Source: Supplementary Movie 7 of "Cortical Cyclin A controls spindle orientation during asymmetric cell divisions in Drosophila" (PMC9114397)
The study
The authors film sensory organ precursor (pI) cells in the back epithelium (notum) of living Drosophila pupae. These cells divide within the plane of the epithelium. The authors ask how the cell cycle, planar cell polarity and spindle orientation are connected, using mutants of polarity genes and altered Cyclin A.

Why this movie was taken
It compares a pI cell in a heterozygous control (left, apparently the panel labelled A) with one in a dsh1 mutant (right, apparently B), at 16-17 h after pupal formation. dsh1 is a Dishevelled allele that removes only its planar polarity activity. Green is Cyclin A tagged with eGFP at its own gene; red is histone H2B::RFP, which marks the DNA of sensory cells. Posterior is to the right. The general methods give z-stacks with 1 µm steps every 3 min; the interval is not stated for this movie, and no clock or scale bar is visible in the frames seen.

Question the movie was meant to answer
Where is Cyclin A in the pI cell over the course of division, and does its distribution depend on the planar polarity activity of Dishevelled?

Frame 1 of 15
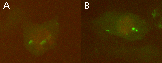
Each panel centres on a sensory organ precursor (pI) cell, which normally divides along the anterior-posterior axis of the notum to give two different daughters, pIIa and pIIb. In this lineage, Frizzled and Dishevelled gather at the posterior cortex and Van Gogh and Prickle at the anterior, and this polarity guides both the spindle and the placement of fate determinants. Cyclin A activates Cdk1 to promote mitotic entry; it is typically cytoplasmic in G2, moves into the nucleus in prophase and is destroyed by the APC/C during prometaphase. The experiment asks whether some Cyclin A also takes a polarised position, and whether that needs Dishevelled's planar polarity activity, which dsh1 removes.

Both cells still appear to be before mitosis, probably in G2. Cyclin A fills each cell diffusely, and H2B marks faint, uncondensed chromatin. The signal is at least as strong over the nucleus as around it, but cytoplasm lying above and below the nucleus could add to that, so it does not show nuclear Cyclin A. The control cell also carries a short, elongated Cyclin A streak in its posterior-lateral half. It lies well inside the cell's outline, so it could be the start of a polarised domain at a narrower apical surface, or an internal structure. The dsh1 cell has only compact bright spots, which could be centrosomes, vesicles or autofluorescent granules; similar spots lie outside it, so they cannot be taken as a polarised Cyclin A pool.

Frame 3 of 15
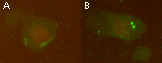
In the control pI cell, part of the Cyclin A now lies along the posterior-lateral side as a thin arc that follows the cell margin. It grew steadily from the short streak present at the start, and the outline of the cell drew in until the two nearly coincide, so the streak was probably the beginning of a cortical crescent. The arc sits where the Frizzled/Dishevelled domain is expected, so Cyclin A is probably being held there by a partner linked to that complex. One candidate from other work is Meru, a scaffold that Dishevelled recruits to the posterior cortex and that Cyclin A binds (PMC12084343), though this movie cannot show binding.

The dsh1 cell forms no such arc. Its Cyclin A remains diffuse, with bright puncta that shift within the cytoplasm near the nucleus. The posterior pair is compact and lies inside the margin, more like vesicles or centrosomes than a cortical domain.

Both cells still seem to be in G2: the chromatin is uncondensed, and neither nucleus has a distinct Cyclin A pool set off from the cytoplasm. The two are therefore at roughly comparable stages.

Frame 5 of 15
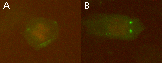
The control pI cell is probably moving from G2 into early prophase: it has become rounder and more compact, as cells do on entering mitosis, and its H2B signal is stronger and clumpier, suggesting that chromatin is starting to condense. Cyclin A has also begun to rise over the nucleus, to roughly one and a half times the level around it. This is probably the first import, although rounding would also thicken the centre of the cell and the nuclear edge is not yet sharp. Cyclin A keeps its posterior-lateral cortical arc through this change. The arc first reached further along the posterior margin, then became fainter and shorter, which could be early release from the cortex or only a focus shift as the cell rounds.

The dsh1 cell still makes no arc, and its Cyclin A is almost even across nucleus and cytoplasm, with faint, uncondensed chromatin. It remains elongated and now probably lags slightly behind the control. Its two posterior puncta quickly moved apart, then held their spacing beside the nucleus. Centrosome separation would look like this, but moving vesicles remain possible without a centrosome marker.

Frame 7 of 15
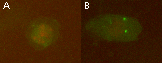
The control pI cell is now clearly in prophase: Cyclin A continues to build up in the nucleus while the chromatin condenses. Its signal fills a now well-bounded, rounded area around the chromatin at more than twice the level of the surrounding cytoplasm, and H2B has resolved into separate clumps. In other cells this import brings Cyclin A-Cdk1 to its nuclear targets. The posterior-lateral arc shrank to a faint patch as the nuclear signal rose. That fits release from the cortex during import, though a focus shift is not excluded, and the imported protein probably comes mostly from the larger cytoplasmic pool, which dims slightly.

The dsh1 cell is further behind, with uncondensed chromatin, no clear nuclear accumulation and still no cortical arc. It is shortening and becoming more oval, perhaps the start of mitotic rounding. Its two puncta moved apart by about half again, then kept that spacing while shifting anteriorly alongside the nucleus. Such paired movement strengthens the case for separating centrosomes, without proving it.

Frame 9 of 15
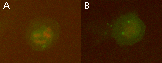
The control pI cell has moved into late prophase. Cyclin A first peaked as a sharply bounded nuclear pool around rod-like chromatin, then lost its even fill and sharp edge, with only a slight fall in level, as H2B resolved into thick, well-separated chromosome masses. This may be the start of nuclear envelope breakdown or of APC/C-driven destruction, but a focus change could contribute. Only a small posterior-lateral patch persists, now apparently inside the margin, so it may be a remnant of the cortical pool or a centrosome.

The dsh1 cell is rounding up for mitosis: its anterior end retracted quickly while its posterior margin stayed nearly fixed, leaving small puncta outside its new edge. Its nucleus shifted posteriorly and now holds about one and a half times as much Cyclin A signal as the cytoplasm around it, after being level with it before, so import has begun and mitotic entry apparently proceeds without the arc. Its two main puncta spread across the nucleus, then came closer again, on its anterior side, and dimmed. That weakens my centrosome reading, though a tilting pair could also look like this.

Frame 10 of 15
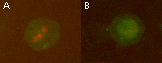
The control pI cell has passed nuclear envelope breakdown and entered prometaphase. Cyclin A no longer fills a distinct nuclear area but spreads almost evenly to the cell margin. The outer cytoplasm brightened as the nuclear pool faded, so mixing explains much of that loss, though APC/C-driven destruction may have begun. The separate chromosome masses have gathered into a compact, oblique row, as if spindle microtubules are starting to congress them. A faint posterior-lateral patch remains to one side of the row, inside the margin. It could be a spindle pole or a remnant of the cortical pool; without a spindle marker, this is unresolved.

The dsh1 cell has now clearly reached prophase: Cyclin A import has continued until the nucleus holds about twice the level of the cytoplasm and stands out with a sharp edge, while H2B is only beginning to condense unevenly. No posterior arc preceded this import, so the cortical pool is probably dispensable for it. The puncta have faded further, giving the centrosome reading no new support.

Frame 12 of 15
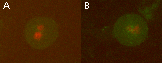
The control pI cell is losing its remaining Cyclin A in prometaphase: the diffuse signal has fallen by about a quarter while the chromosomes gather into two compact masses, probably through spindle-driven congression. The posterior-lateral patch briefly lengthened into an arc hugging the margin, then disappeared. A spindle pole would not spread along the margin in this way, so the patch was more likely residual cortical Cyclin A, and some of this pool outlasts nuclear envelope breakdown. Its loss alongside the diffuse pool fits APC/C-driven destruction, although a focus shift could exaggerate the final step.

The dsh1 cell has now entered prometaphase too. Nuclear Cyclin A first sharpened to a peak, then spread throughout the cell within one frame as the nuclear envelope broke down. The total signal did not fall at that step, so it shows mixing rather than destruction. The cell is fully round, with condensed H2B clustered centrally and a few small Cyclin A spots among the chromosomes, perhaps chromatin-associated protein or noise. No posterior arc appears even now; the diffuse signal beyond its posterior-lateral margin lies outside the cell, probably in a neighbour. Mitotic entry therefore proceeds without a visible crescent.

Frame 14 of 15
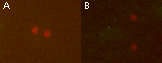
Both pI cells have cleared Cyclin A and separated their chromosomes, but along different axes. In the control, chromosomes first joined into a plate across the anterior-posterior axis, with Cyclin A down to about half its level in the preceding frame but still visible, then split into two sets lying nearly along that axis as Cyclin A became undetectable. This is anaphase with a polarity-aligned spindle. A steep loss already under way at the plate stage fits APC/C-driven destruction; in fly mitosis Cyclin A is normally degraded in prometaphase, and a stabilised form delays anaphase (PMC11152073).

The dsh1 cell lost about half of its Cyclin A in one frame while its chromosomes still lay as two adjacent clumps along the anterior-posterior axis, and the rest by the next. Its sets then separated widely at nearly right angles to that axis, so the clumps were probably an incompletely resolved plate, not early anaphase. Destruction and segregation therefore proceed without the crescent, whereas orientation fails, as expected: pI divisions are randomly oriented in planar polarity mutants, including dsh1 (PMC2637423). One cell cannot show that missing cortical Cyclin A causes this. A punctum outside the dsh1 cell outlasts the clearance, so it is probably unrelated to its mitotic Cyclin A.

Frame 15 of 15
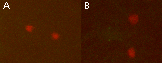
Both pI cells are finishing chromosome segregation, and each keeps the division axis it set at anaphase onset. In the control, the two chromosome sets slightly more than double their separation while staying compact and about 15° from the anterior-posterior axis. This fits late anaphase, with spindle elongation probably adding to the separation.

In the dsh1 cell, the already distant sets move about 15% further apart, still nearly perpendicular to that axis. Both look larger, and one is rounder and more even, but both also more than double in H2B signal as the background rises. Decondensing chromatin would not gain signal like this, so a focus or exposure change contributes and telophase is not established. Although this cell entered prometaphase later, its wide separation makes it seem level with or ahead of the control, so the missing crescent did not visibly delay anaphase here.

Cyclin A does not reappear in either cell. The faint puncta beside the dsh1 sets again look unrelated. Cytokinesis and daughter fates cannot be judged without membrane or fate markers. Overall, planar polarity activity of Dishevelled appears needed for the posterior crescent and the division axis, but not for nuclear import or destruction of Cyclin A.

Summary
Cyclin A activates Cdk1 for mitotic entry, while planar polarity orients the division of the pI cell. Times are frame numbers, because the interval is unknown.

In the control, Cyclin A was diffuse in G2, with part of it in a posterior-lateral cortical arc that grew from a short streak (frames 1-4). The arc weakened as chromatin condensed and Cyclin A entered the nucleus (from about frame 5, peak frame 8). Chromosomes resolved (frame 9), and nuclear envelope breakdown spread Cyclin A through the cell (frame 10). The diffuse pool then faded, by a quarter by frame 12 and by about half again in frame 13, probably through APC/C-driven destruction. Chromosomes had separated by frame 14 and lay about 15° from the anterior-posterior axis in frame 15.

The dsh1 cell formed no arc. It rounded up while importing Cyclin A (frames 8-11), was in prometaphase by frame 12, lost about half its Cyclin A in frame 13 and had cleared the rest and separated its chromosomes by frame 14. Its axis was nearly perpendicular to the anterior-posterior axis. Nuclear import and clearance therefore occurred without a visible crescent, but with misorientation.

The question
The movie answers partly. In the control, Cyclin A is diffuse and partly cortical in G2 to early prophase (frames 1-5), increasingly nuclear through prophase (frames 5-9), diffuse after envelope breakdown (frames 10-13) and undetectable by anaphase (frames 14-15). A cortical remnant is visible as late as frame 11. The dsh1 cell repeats the diffuse, nuclear, released and cleared phases but shows no cortical arc in any frame. This supports a need for Dishevelled's planar polarity activity in cortical recruitment. It rests on one cell per genotype, without a cortical marker, and a crescent outside the focal planes could be missed. The movie cannot show whether Cyclin A is excluded from the G2 nucleus, show binding, or show that losing cortical Cyclin A misorients the division.

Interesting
1. The clearest part of the control arc is more lateral than posterior (frame 5), well off the later division axis (frame 15), although the posterior chromosome set does tilt toward the arc's side. The cortical domain may be broader than the visible arc, or the spindle may average several cues. Confidence is low, as cell tilt could explain it. Test: image Cyclin A, Frizzled and a spindle marker together in 3D.

2. Some cortical Cyclin A seems to outlast envelope breakdown, lengthening briefly in frame 11 before vanishing by frame 12. A control cell in Supplementary Movie 1 likewise keeps a posterior patch for several frames after breakdown, fading with the diffuse pool. Cortical binding might delay its destruction, or the falling diffuse pool might simply reveal it. Confidence is moderate. Test: compare decay of the two pools, with and without APC/C inhibition, and measure exchange by photobleaching.

3. The dsh1 cell went from first nuclear import to separated chromosomes in about five or six frames, against about nine in the control; from envelope breakdown it took two frames against four. Polarity might influence mitotic timing, for instance if spindle alignment takes time. Confidence is low: this is one cell each, and the panels may have different intervals. Test: time envelope breakdown to anaphase in many cells, including other polarity mutants.

